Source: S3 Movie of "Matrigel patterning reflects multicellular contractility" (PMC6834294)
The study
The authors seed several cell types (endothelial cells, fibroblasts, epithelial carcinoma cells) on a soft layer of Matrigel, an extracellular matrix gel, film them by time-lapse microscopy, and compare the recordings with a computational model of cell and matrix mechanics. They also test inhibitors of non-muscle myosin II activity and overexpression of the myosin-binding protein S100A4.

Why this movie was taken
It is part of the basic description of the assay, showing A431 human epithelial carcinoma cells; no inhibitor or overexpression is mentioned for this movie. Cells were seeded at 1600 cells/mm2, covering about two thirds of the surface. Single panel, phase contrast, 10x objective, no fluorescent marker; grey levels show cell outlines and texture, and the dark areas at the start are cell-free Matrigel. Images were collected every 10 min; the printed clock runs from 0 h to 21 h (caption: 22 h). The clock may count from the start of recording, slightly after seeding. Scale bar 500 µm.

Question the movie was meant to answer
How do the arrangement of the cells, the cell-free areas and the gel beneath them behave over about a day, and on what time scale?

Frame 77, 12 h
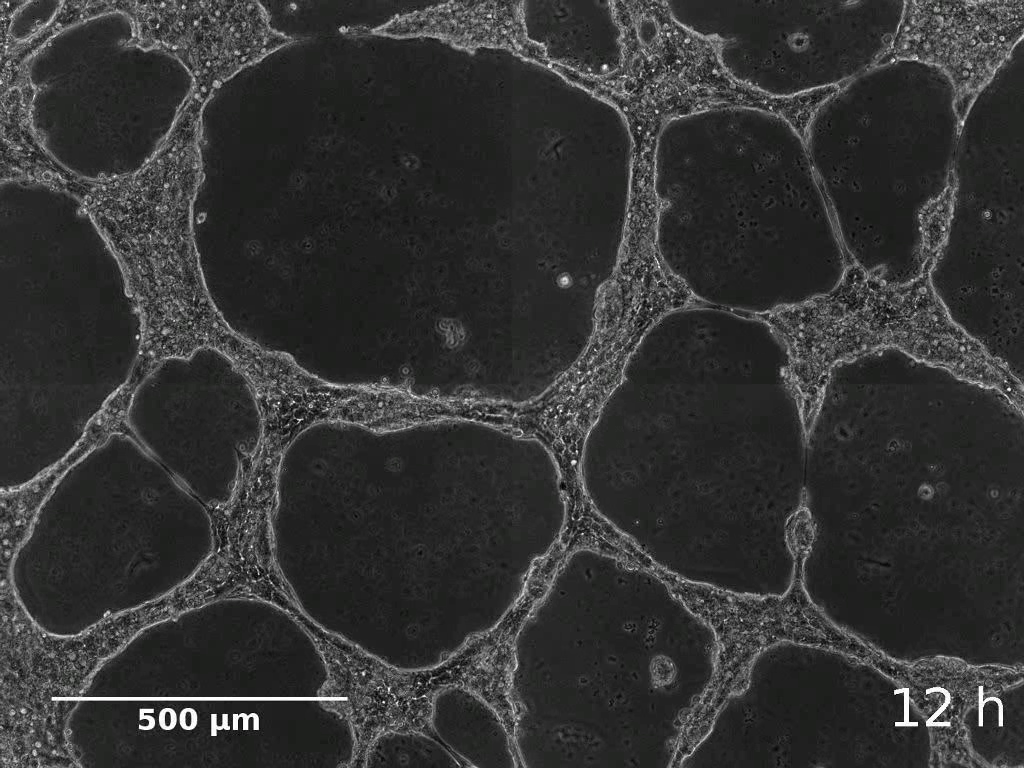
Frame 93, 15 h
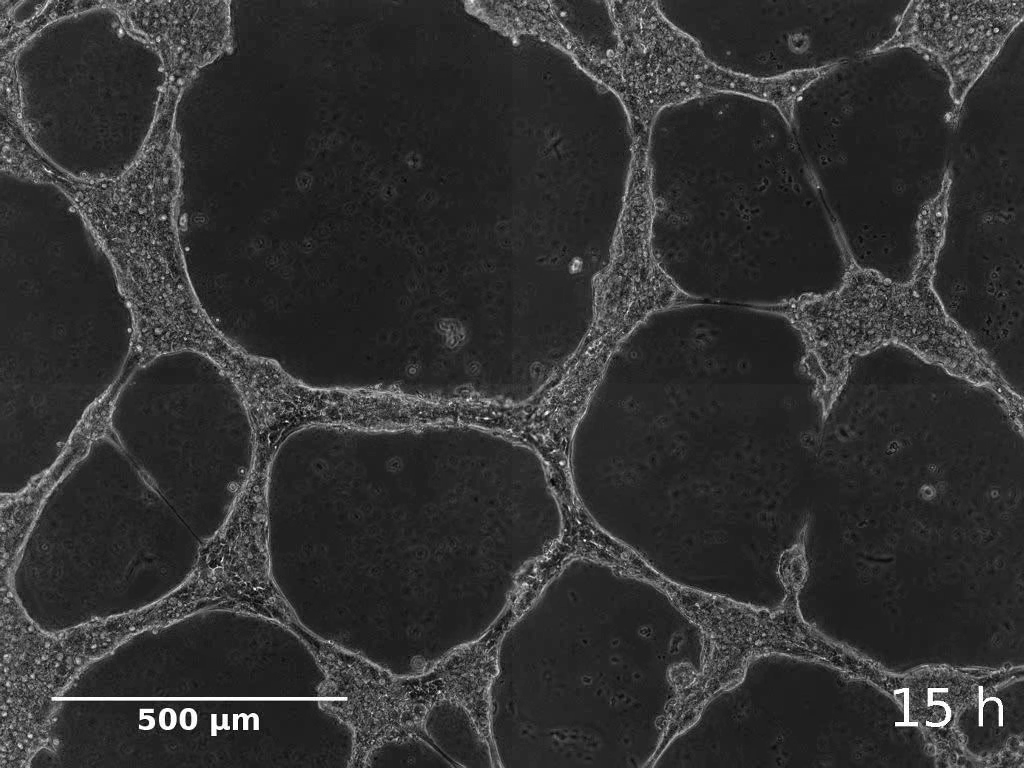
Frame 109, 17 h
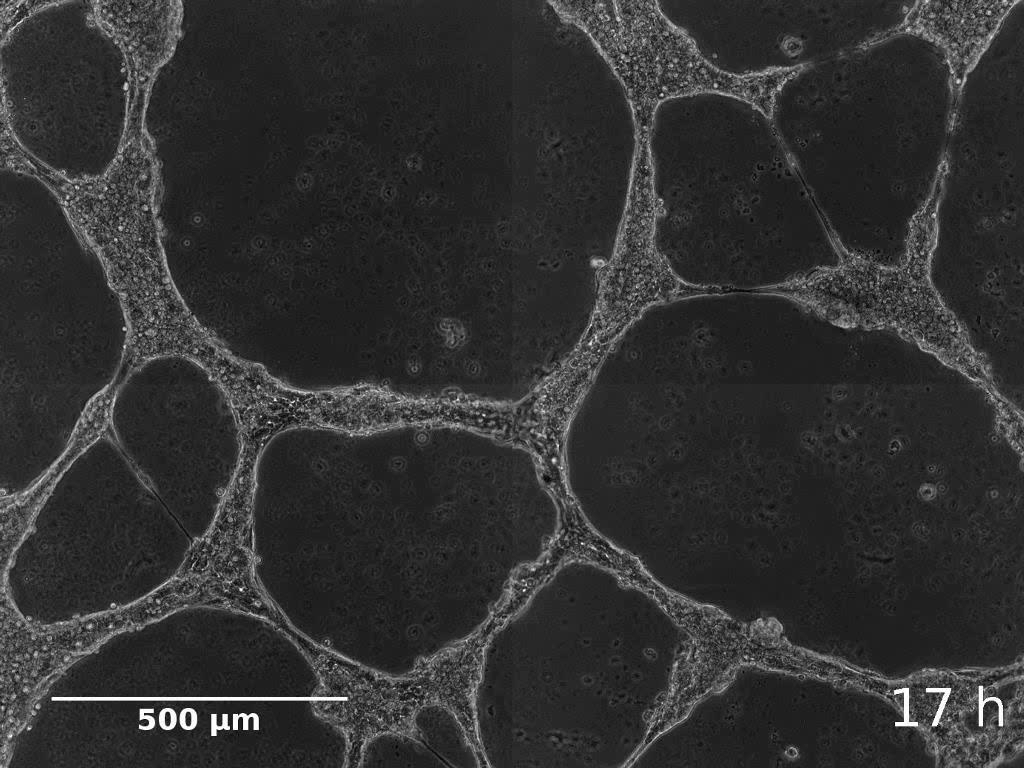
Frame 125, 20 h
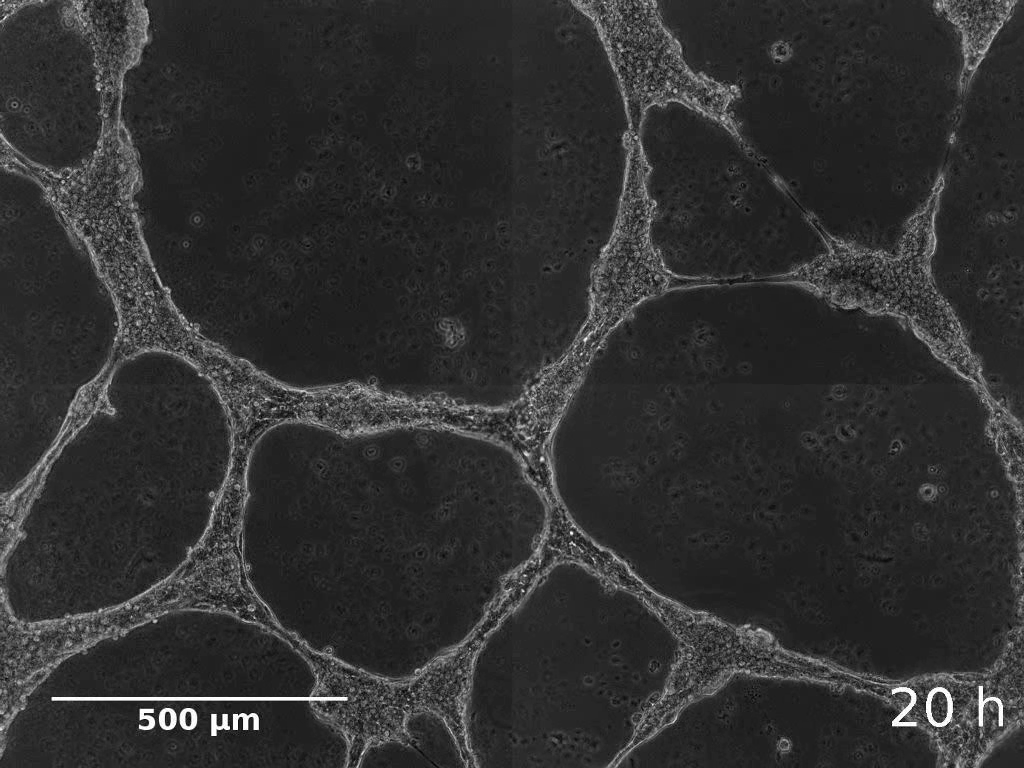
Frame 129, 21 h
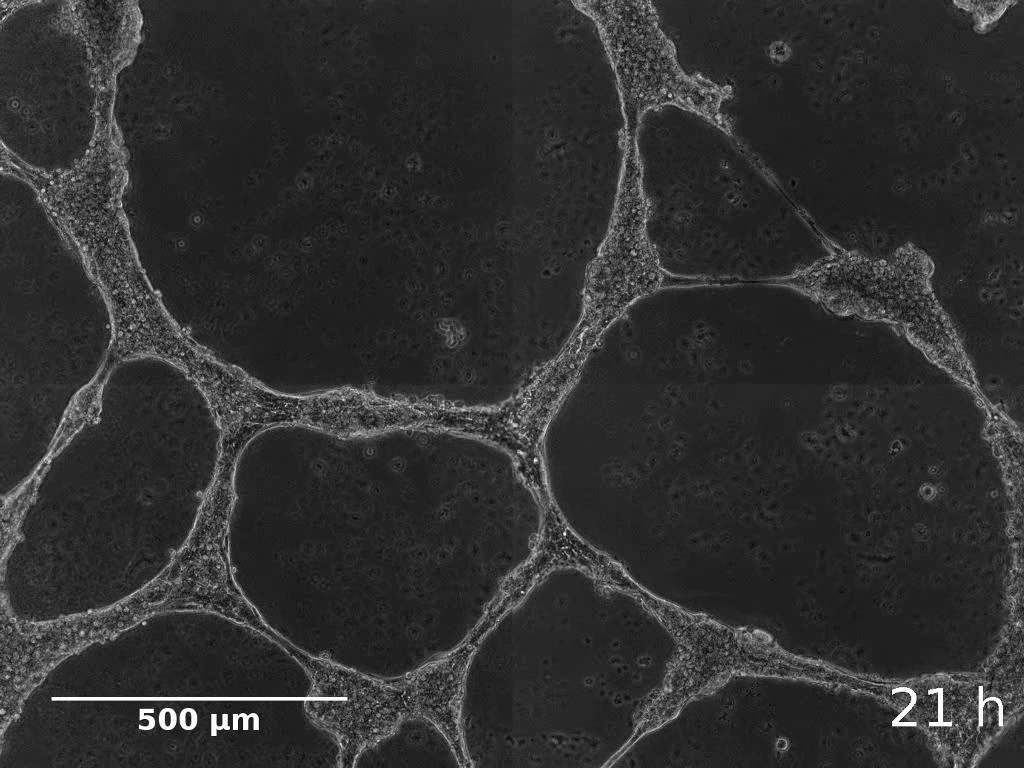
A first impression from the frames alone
Late in the movie the strand withdraws and leaves bodies behind, whereas early strands pulled surface material in. Frames: from about 14-15 h a small out-of-focus ring and a fainter spot emerge at the edge of the left strand. Both then keep their place to 21 h while the strand moves outward, opening a bare interval of very roughly 50-100 µm. Other marks in the gap also stay fixed. At 0-1 h and 6-9 h, by contrast, specks and round cells moved toward strands. Inference: coupling between strand and gel surface may change with time, from hauling the gel to slipping over it. The mobile surface may be used up, adhesions may be cleared, or the bodies may lie deeper. Established knowledge: cells can pull, compact and degrade basement-membrane gel.

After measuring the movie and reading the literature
Stationary deep marks mistaken for late slippage
Two blurred bodies do stay behind as a band of cancer cells retreats late in the film, but 31 of the 34 clearly moving or still marks tracked in the same hole were already still at about 8 hours, while loose specks elsewhere were still being drawn to the cells, so the film gives no good evidence that the cells lose their grip on the gel.

Depth could not be measured: there is one focal plane and no beads. What follows shows which marks move and when; the cause is inferred.

The movie shows A431 carcinoma cells gathering a soft gel into strands around growing holes. The first reader saw two bodies stay put while the left strand withdrew, and proposed that strands first haul the gel and later slip over it.

One of the two bodies truly stays. The ring appears at frame 89 and holds position within about a pixel from frame 96 to 129, while the rim moves about 100 µm away. The spot rode the rim, came off at frames 94-95 and crept about 25 µm towards the strand. It is shed debris rather than a gel marker.

The contrast with early times does not hold in this hole. At about 8 h, 31 marks there were already still and 3 moved; one clump is still from about 2 h. Meanwhile a bright body kept travelling towards the nearly stationary right rim until about 18 h. In the upper right hole, sharp specks drift past blurred rings that stay put in the same frames. Two depths, a fixed floor and a mobile upper layer, is the simplest account.

Some measurements go the other way. The ratio of moving to still marks falls from 34/17 at about 8 h to 6/84 at about 18-19 h, when only one of six movers headed for an edge. Of 43 long tracks, 18 were always still, but 4 moved and then stopped, and all 8 early movers followed to frame 128 ended nearly still. Sharpness did not separate moving from still marks after frame 48. Clearing or settling of the upper layer is therefore likely to contribute, and a true loss of grip is not excluded.

In S10, one newly opened hole in the mutS100A4 panel had 35 moving marks, 31 towards an edge, and 14 still ones late in the recording; other holes had 7 and 67. Late hauling is thus possible in that line, in one hole. S4 and S8 do not decide the matter, and the S9 control is this same recording.

The paper reports co-movement and plots four features on this recording to 20 h (Fig 1C). The passages read do not mention fixed marks or changing coupling. In PMC6327038 bead displacement is fast, then sustained.

Verdict: the bodies are real, but the supposed change mostly compares floor marks late with surface objects early. Interest is low; bead tracking at known depths would settle it.

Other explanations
(1) Upper mobile layer locally used up or settling onto the floor, coupling otherwise unchanged (about 20% as main cause; probably contributes). For: falling moving fraction, movers that stop. Against: does not explain marks in the central hole already still by f48, or the clump still from f13.
(2) True change from hauling to slipping (about 7%). For: rim leaves the ring behind; movers scarce and not edge-directed at f109-119. Against: still marks early, edge-directed movers to about f103, bright body to about f106, 8 of 9 movers at f119-129 edge-directed (though some lie on or beside the retracting thin strand, and one is the spot itself); S10 late streaming.
(3) Optical dirt or tile seams (about 1%). Against: ring changes shape, emerges from under cells, lies far from seams.
(4) Active deposition by the strand (about 2%). For the spot, passive shedding is seen; for the ring, uncovering and release cannot be told apart directly.

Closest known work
PMC6834294 (source, opened): same recording, four features tracked to 20 h; does not discuss fixed marks. Nearest other paper: PMC6327038 (opened, passages): cells recruit matrix on Matrigel; in synthetic dextran fibres bead displacement rises fast for 4 h, then linearly, with continued deformation after network stabilisation. Same: fast then sustained matrix displacement. Differs: endothelial cells, embedded beads in fibres. PMC13768457 (opened, passages): matrix landmarks drawn towards spheroids at 2-47 µm/h, some stationary for long periods; differs in being embedded spheroids. PMC4263020 and PMC9600603 seen as abstracts only. What is left as new: only the description of still marks beneath moving ones in this movie; no new biology shown.

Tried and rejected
Blob linking: identity jumps. Unverified patch matching: false motion at seams and before about f49; superseded by forward-backward checked tracks. Sharpness as a depth measure: does not separate classes after f48, so not used as proof. Duplicate-frame check: no identical frames; regular difference peaks are likely keyframes. S9 control: same field, not a replicate. Round-cell track from (375,210) dropped (NCC 0.38). Six literature searches returned no report of a haul-to-slip switch; limited coverage.

